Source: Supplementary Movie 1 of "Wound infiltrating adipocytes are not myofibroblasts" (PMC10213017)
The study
The authors use genetic lineage tracing, live imaging, transcriptomics and transplantation in mice to ask how mature skin adipocytes and fibroblasts respond to injury. Cutting out the explant serves as the injury: 2 mm punches of newborn (postnatal day 0-1) mouse back skin, down to below the panniculus carnosus muscle, are kept in culture for up to five days.

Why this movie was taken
It is the day 0 recording in a series of live movies covering day 0 to day 5. The explant is from an AdipoqCre;R26mTmG mouse: cells of the adiponectin (adipocyte) lineage carry membrane GFP (green); all other cells carry membrane tdTomato (red). The red structures are not labelled in the frames. Single panel, live 3D multiphoton microscopy at 37 °C. The printed clock runs from 0:00:00 to 19:44:27 (read as h:min:s) over 39 frames, about 31 min apart. Scale bar 30 µm.

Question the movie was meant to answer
What do adipocyte-lineage cells do, in shape and position, during the first hours after the skin is explanted?

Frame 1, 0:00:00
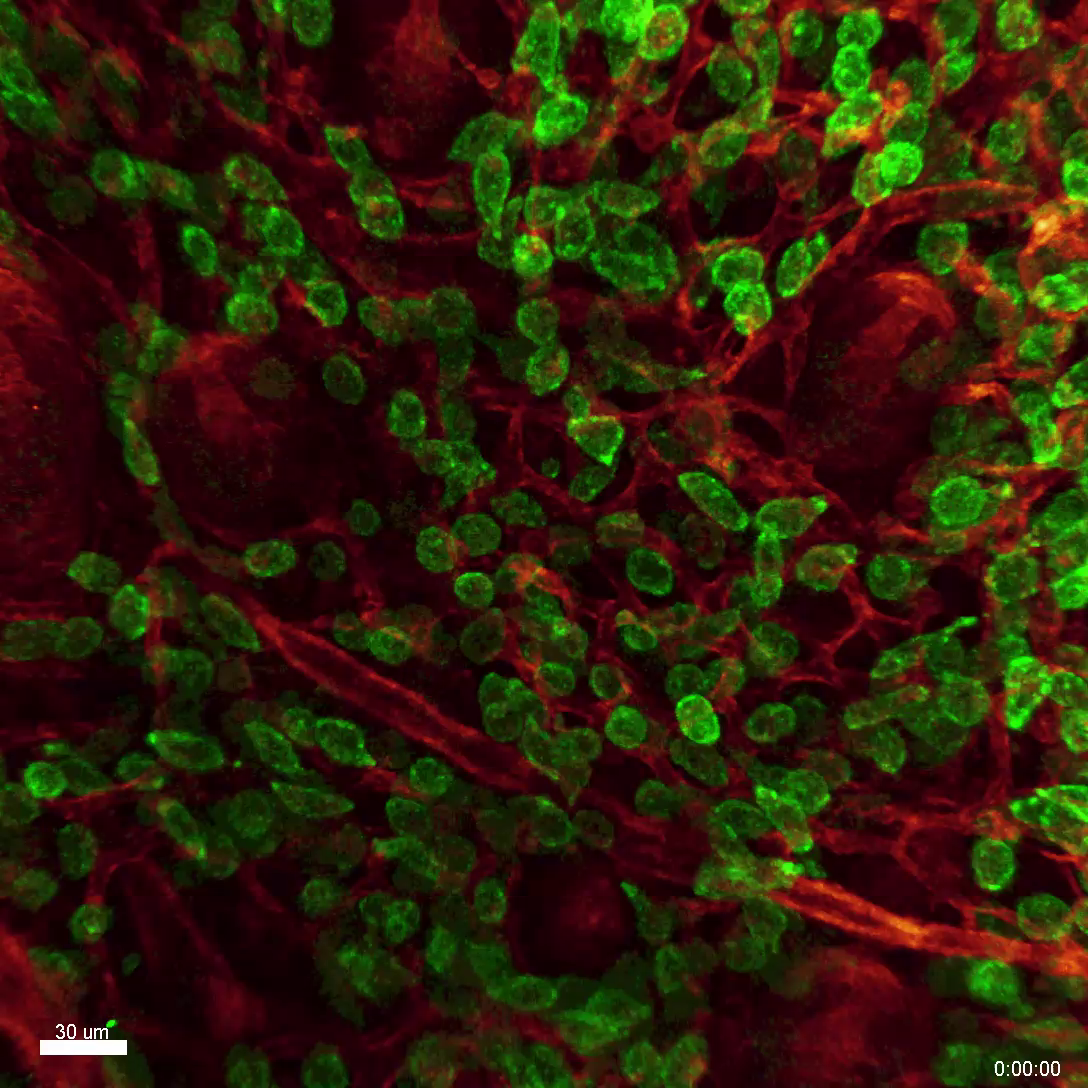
This is the fat layer of newborn mouse skin, where young dermal adipocytes store lipid and signal to the follicles, vessels and fibroblasts around them. Adiponectin-driven Cre permanently switches a cell from membrane tdTomato to membrane GFP, so GFP records adipocyte history and would persist even if a cell stopped being an adipocyte. Cutting out the punch severs blood supply, nerves and tissue tension at once, and the experiment asks whether the adipocyte lineage stays put, changes shape or moves in response.

At the start, the lineage still looks like resident, settled tissue. Most GFP cells are round or oval, only about 12–20 µm across, with a smooth outline and a dimmer interior. That fits small, immature adipocytes holding lipid, though lipid itself is unstained. They sit singly or in loose clusters along and between tdTomato-positive branching tubes and strands, probably vessels with stromal cells, and around large, faint rounded bodies that are probably hair follicles. A minority are spindle-shaped or taper to a point; they may be squeezed between neighbours, less mature, or already reacting to the cut. Cells with both signals may be recently recombined cells retaining tdTomato, or overlap in depth. One time point cannot show movement.

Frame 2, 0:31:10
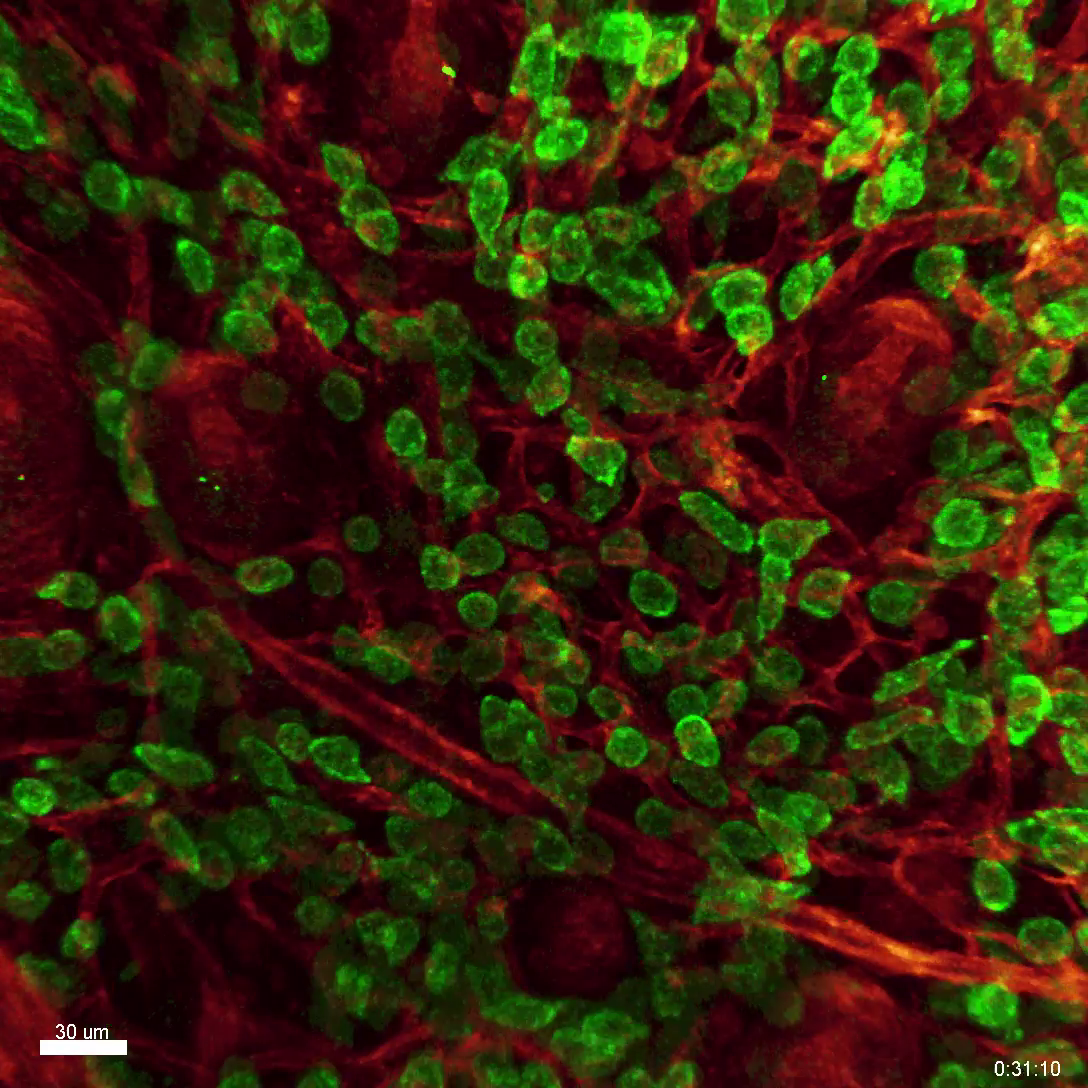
The adipocyte lineage mostly stays put over this first half hour. Nearly all GFP cells shift by roughly 6–9 µm, but the tdTomato-positive vessel-like tubes, the stromal strands and the presumed follicles shift with them in nearly the same direction. The tissue is therefore being carried as a sheet, probably by the explant settling and relaxing after losing its tension, or by stage drift, and this is not migration. The real test of motility is whether a cell changes neighbours, and the stacked pair and the spindle-shaped cell beside the follicle keep theirs.

Shape is also largely conserved: rounded cells remain rounded, and tapered cells keep their points. A few outlines look slightly more pointed, but with only two time points this could be a change in viewing depth as the tissue moves. The persistence of the tapered minority makes an early, rapid reaction to the cut less likely in those cells, though shape alone cannot tell immaturity from crowding. No widespread rounding up or rupture is visible, so the cells probably remain intact.

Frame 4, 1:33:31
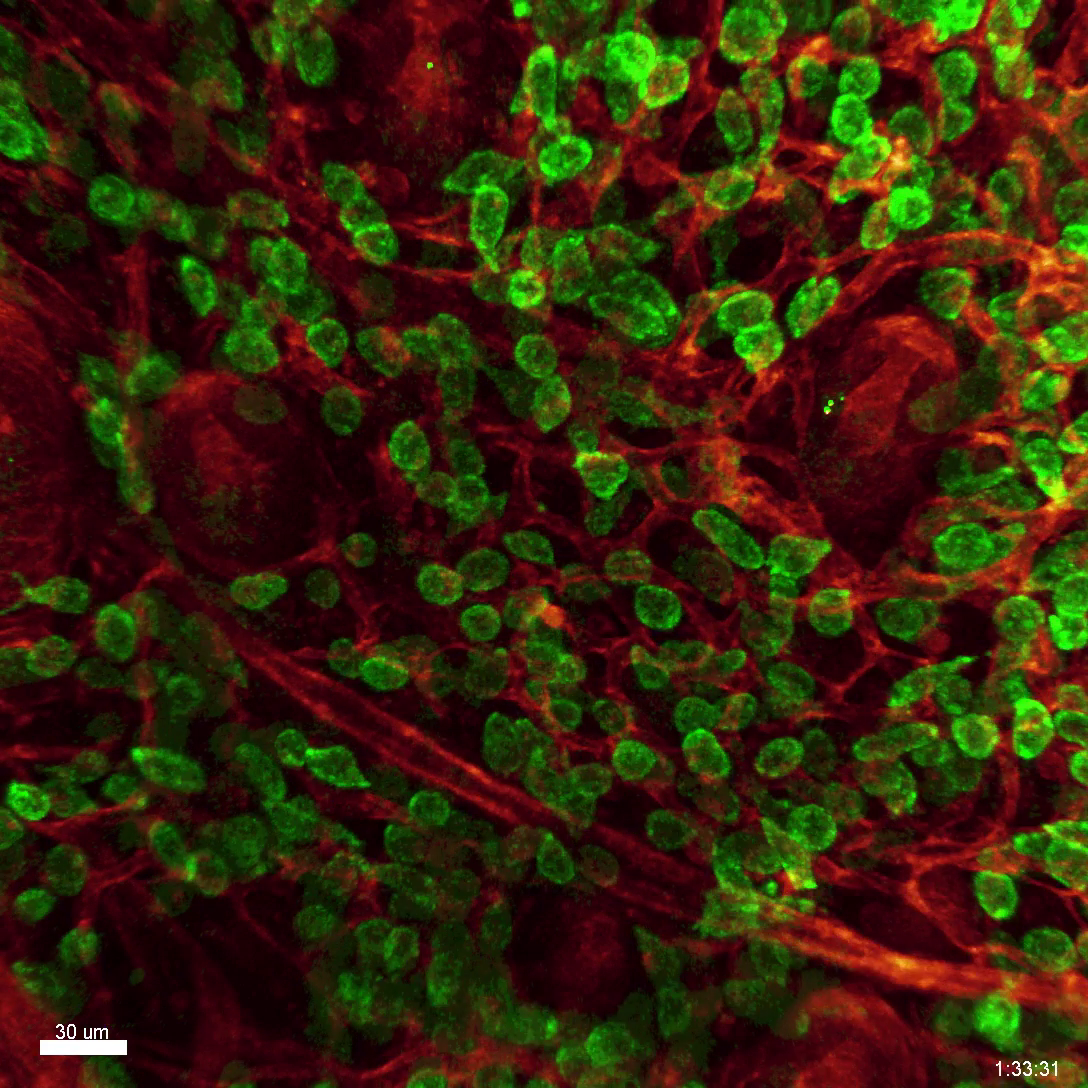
The adipocyte lineage is still holding its place an hour later. The neighbours used as a test of motility pass again: the stacked pair and the oval cell beside the follicle keep their order and stay next to the same vessel-like strands. GFP cells and tdTomato-positive tissue shift together again, but unevenly, by roughly 8 µm at one edge of the field and 4 µm at the opposite edge. Stage drift alone would move everything equally, so the explant itself is probably still deforming slightly as it relaxes.

Most cells remain smooth and rounded. A few tapered ones look blunter while others keep their points, including the teardrop cell near the left-hand follicle, so no common shape change has begun. Deformation and slight focus shifts could explain the differences. A compact, bright tdTomato-positive cell stands out more among the central GFP cells; it could be a stromal or immune cell, but the marker cannot identify it. The lineage shows no coordinated response to injury yet.

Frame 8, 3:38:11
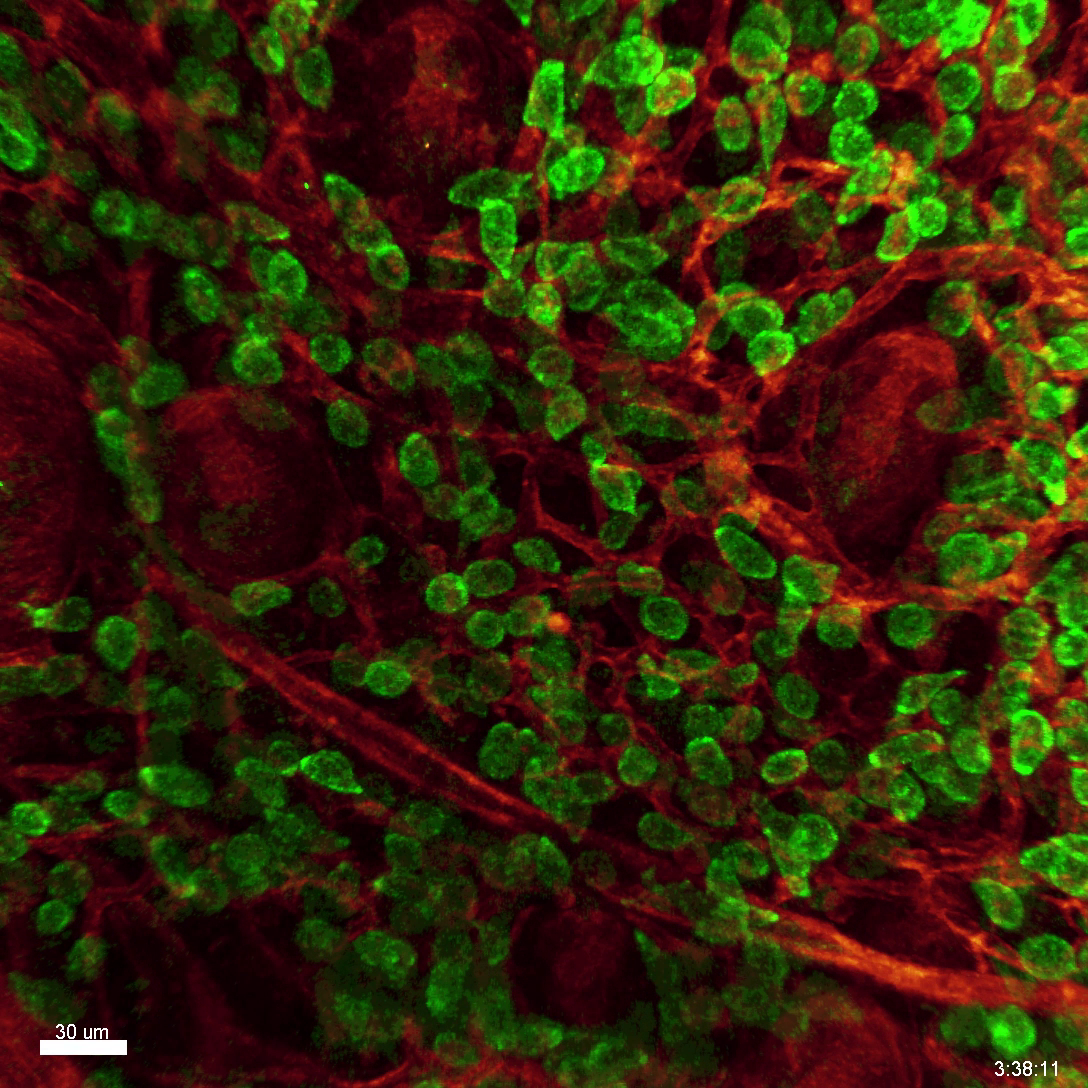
The adipocyte lineage is still resident three and a half hours after the cut, and the tissue around it is calming. Over two hours, GFP cells and tdTomato-positive strands shift together by only about 3–6 µm, less than in the first half hour, as expected if the explant's early settling is nearly spent. The stacked pair remains together beside its branching strand, and the compact tdTomato-positive cell keeps its place among the central GFP cells.

Small shape changes now appear in individual cells. A slender cell bordering the right-hand follicle gradually becomes a broader oval, while a cup-shaped cell in the centre becomes more angular and ends in a short point. These opposite changes occur with little displacement, so they could reflect local cortical remodelling, but tilting or altered viewing depth could produce the same outlines. Most cells remain rounded. There is still no shared elongation or travel, so any injury response in this lineage is either not yet expressed as movement or limited to a few cells.

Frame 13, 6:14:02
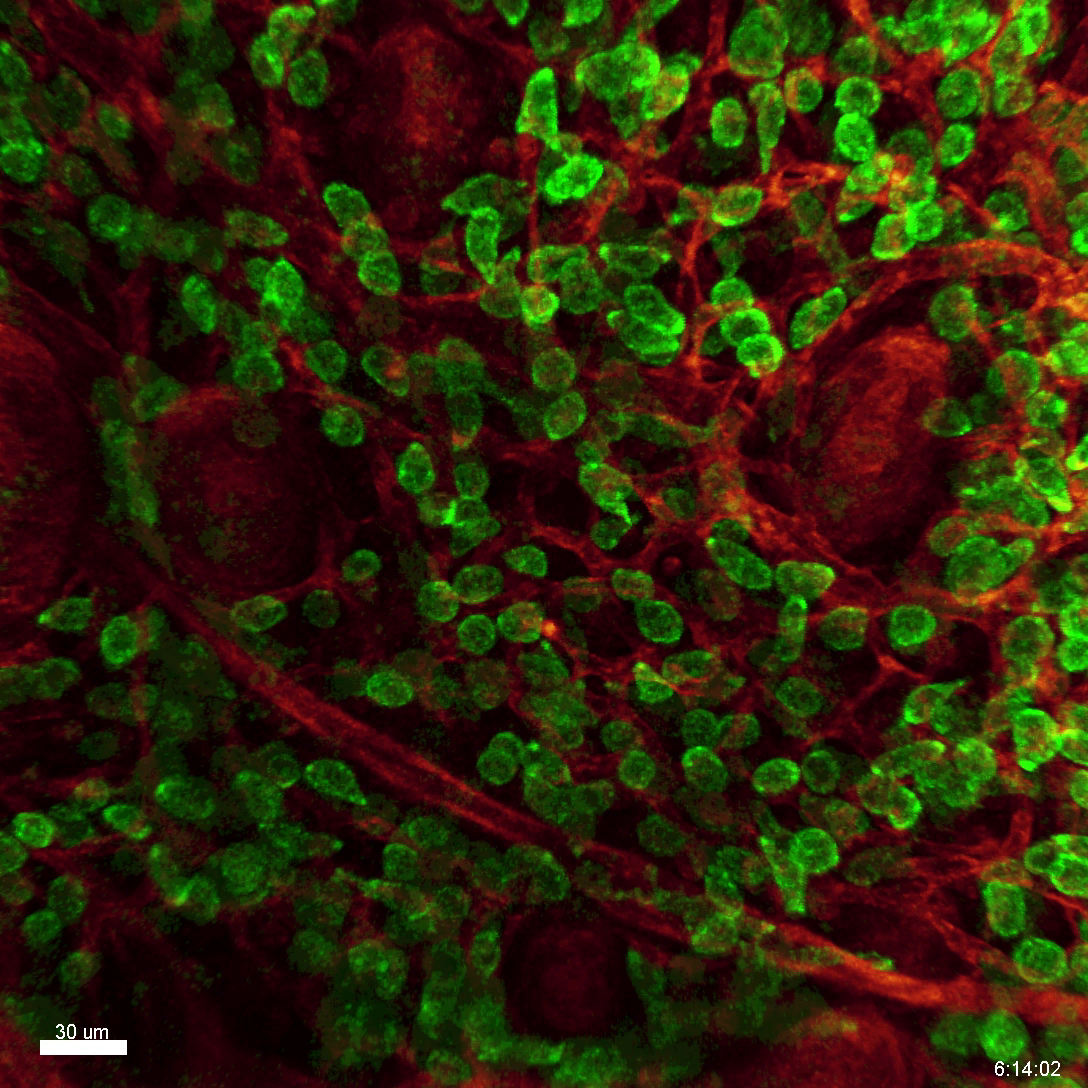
A few adipocyte-lineage cells are now remodelling their outlines while staying anchored among their neighbours. The central cell that had formed a short point gradually draws it out into a thin, bent tail, while its GFP-positive body stays beside the same tdTomato-positive strands. Because this builds over about two hours and nearby cells keep their shapes, it favours true local remodelling over the tilting considered earlier. Actin-driven protrusion is a likely cause, but a trailing or tethered bit of membrane would look similar, and the cell has not travelled toward its tip. Below the upper follicle, a blocky cell narrows into a curved, tapering form, perhaps through cortical contraction or squeezing by neighbours.

The lineage as a whole remains in place: the stacked pair stays together, and cells and stroma shift jointly by only about 3–4 µm. Most cells are still round or oval, so this is scattered, cell-by-cell change. Whether the injury triggered it cannot be told without an uninjured comparison.

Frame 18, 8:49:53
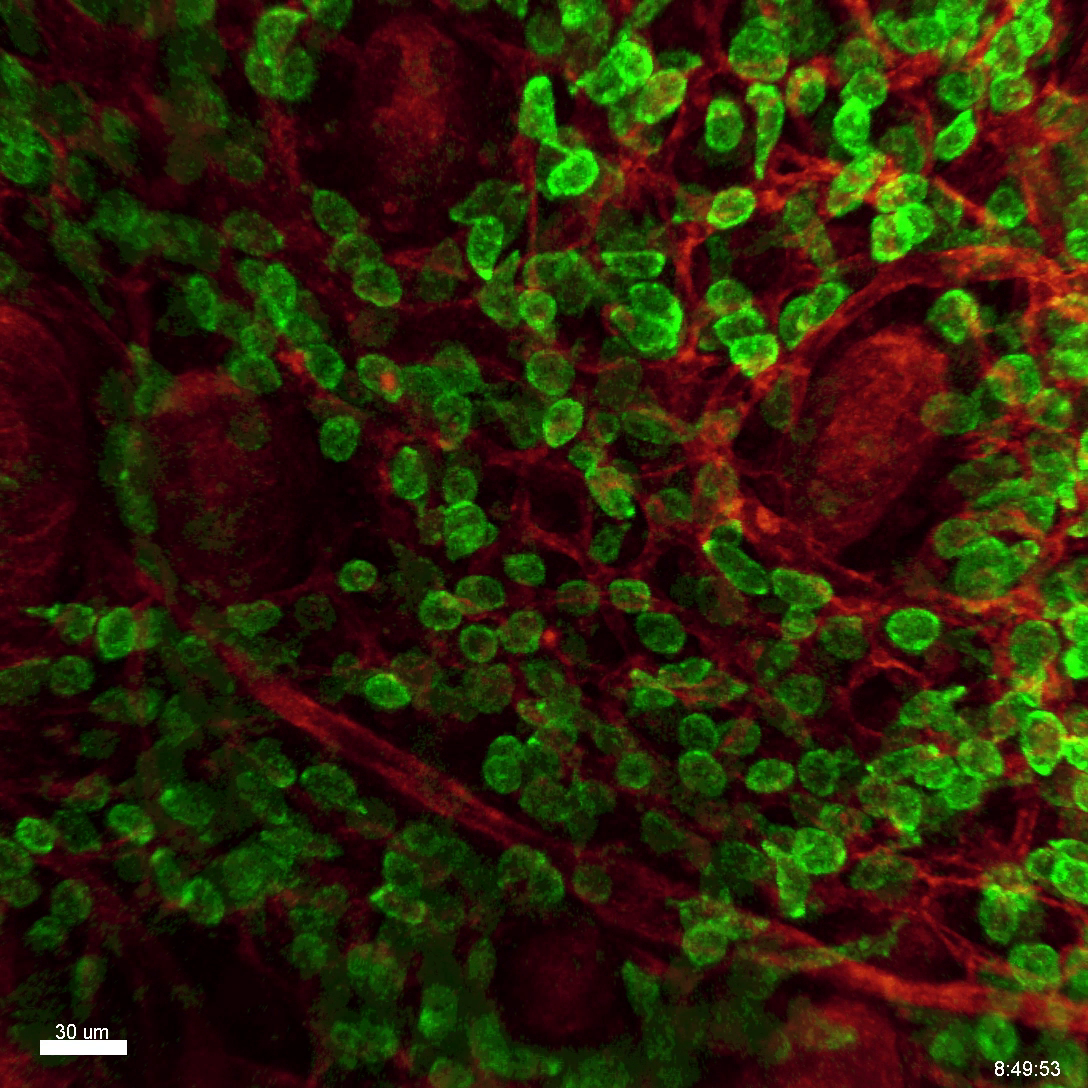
A few adipocyte-lineage cells keep reshaping their edges, and at least one protrusion proves reversible. The central cell draws its bent tail back to a short, blunt tip within half an hour and keeps that bright tip on an elongated body in the same place. A retraction this quick makes permanently tethered membrane less likely, though the tail may have turned out of view, and a dimmer GFP neighbour points its own process at the same gap.

Other cells become more pointed. Below the upper follicle, the lower end of a blocky cell narrows into a thin process reaching its rounded GFP neighbour; overlap could mimic contact. The curved cell nearby refills into a teardrop, so its narrowing was not a lasting contraction.

Beside the right-hand follicle, one long GFP profile resolves into two overlapping ovals. Without visible mitotic rounding, an underlying cell slipping into view, or a small local displacement, is likelier than division.

The stacked pair stays together and most cells remain rounded. This suggests local, unsynchronised cortical activity, still without sustained migration.

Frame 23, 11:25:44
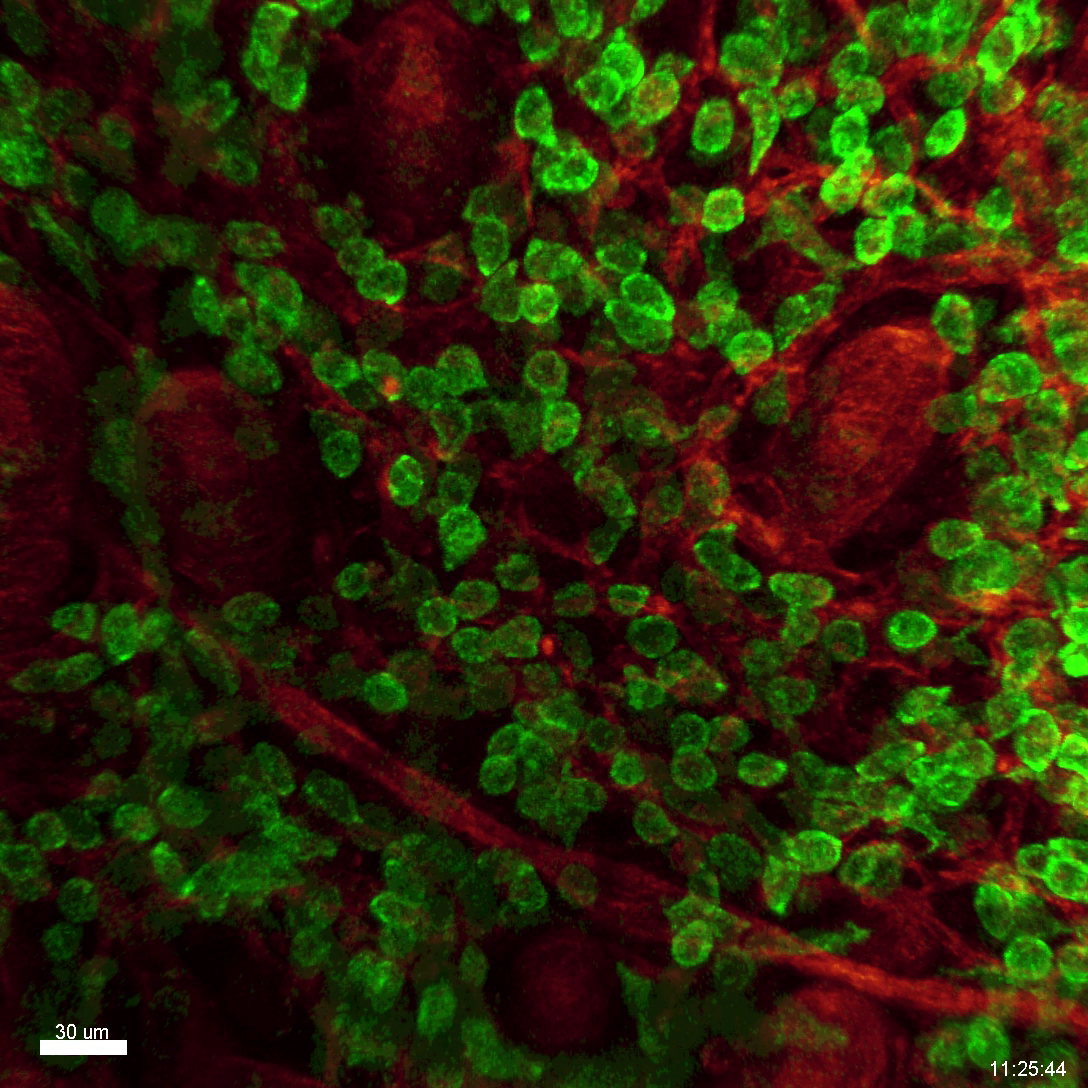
The adipocyte lineage stays in place nearly eleven and a half hours in, with individual cells still changing outline in both directions. Below the upper follicle, the cell that had drawn out a process broadens into an oval, mostly in the last hour. It still touches its GFP neighbour, but neither has moved through the other's position. Like the earlier tail, this suggests reversible cortical contraction and spreading that does not pull the cell along. Meanwhile, a dim cell above the vessel-like tube arching over the right-hand follicle becomes more angular, with points between strands; it may be spreading or coming into focus.

The two ovals beside that follicle again blend into one long profile, which supports overlap over division. The slender, tapered cell near the upper vessels keeps its shape, so some tapering is stable. The lower cell of the stacked pair stays by its strand, while its partner dims and merges with faint cells behind it; shared shifts are only about 1–4 µm.

The tdTomato-positive meshwork around the central GFP cells is now clearly losing contrast, while the follicle texture stays sharp and most GFP outlines are still clear. That makes simple loss of focus a weaker explanation than regression of unperfused capillaries or retraction of stromal cells, though a small change of depth could contribute.

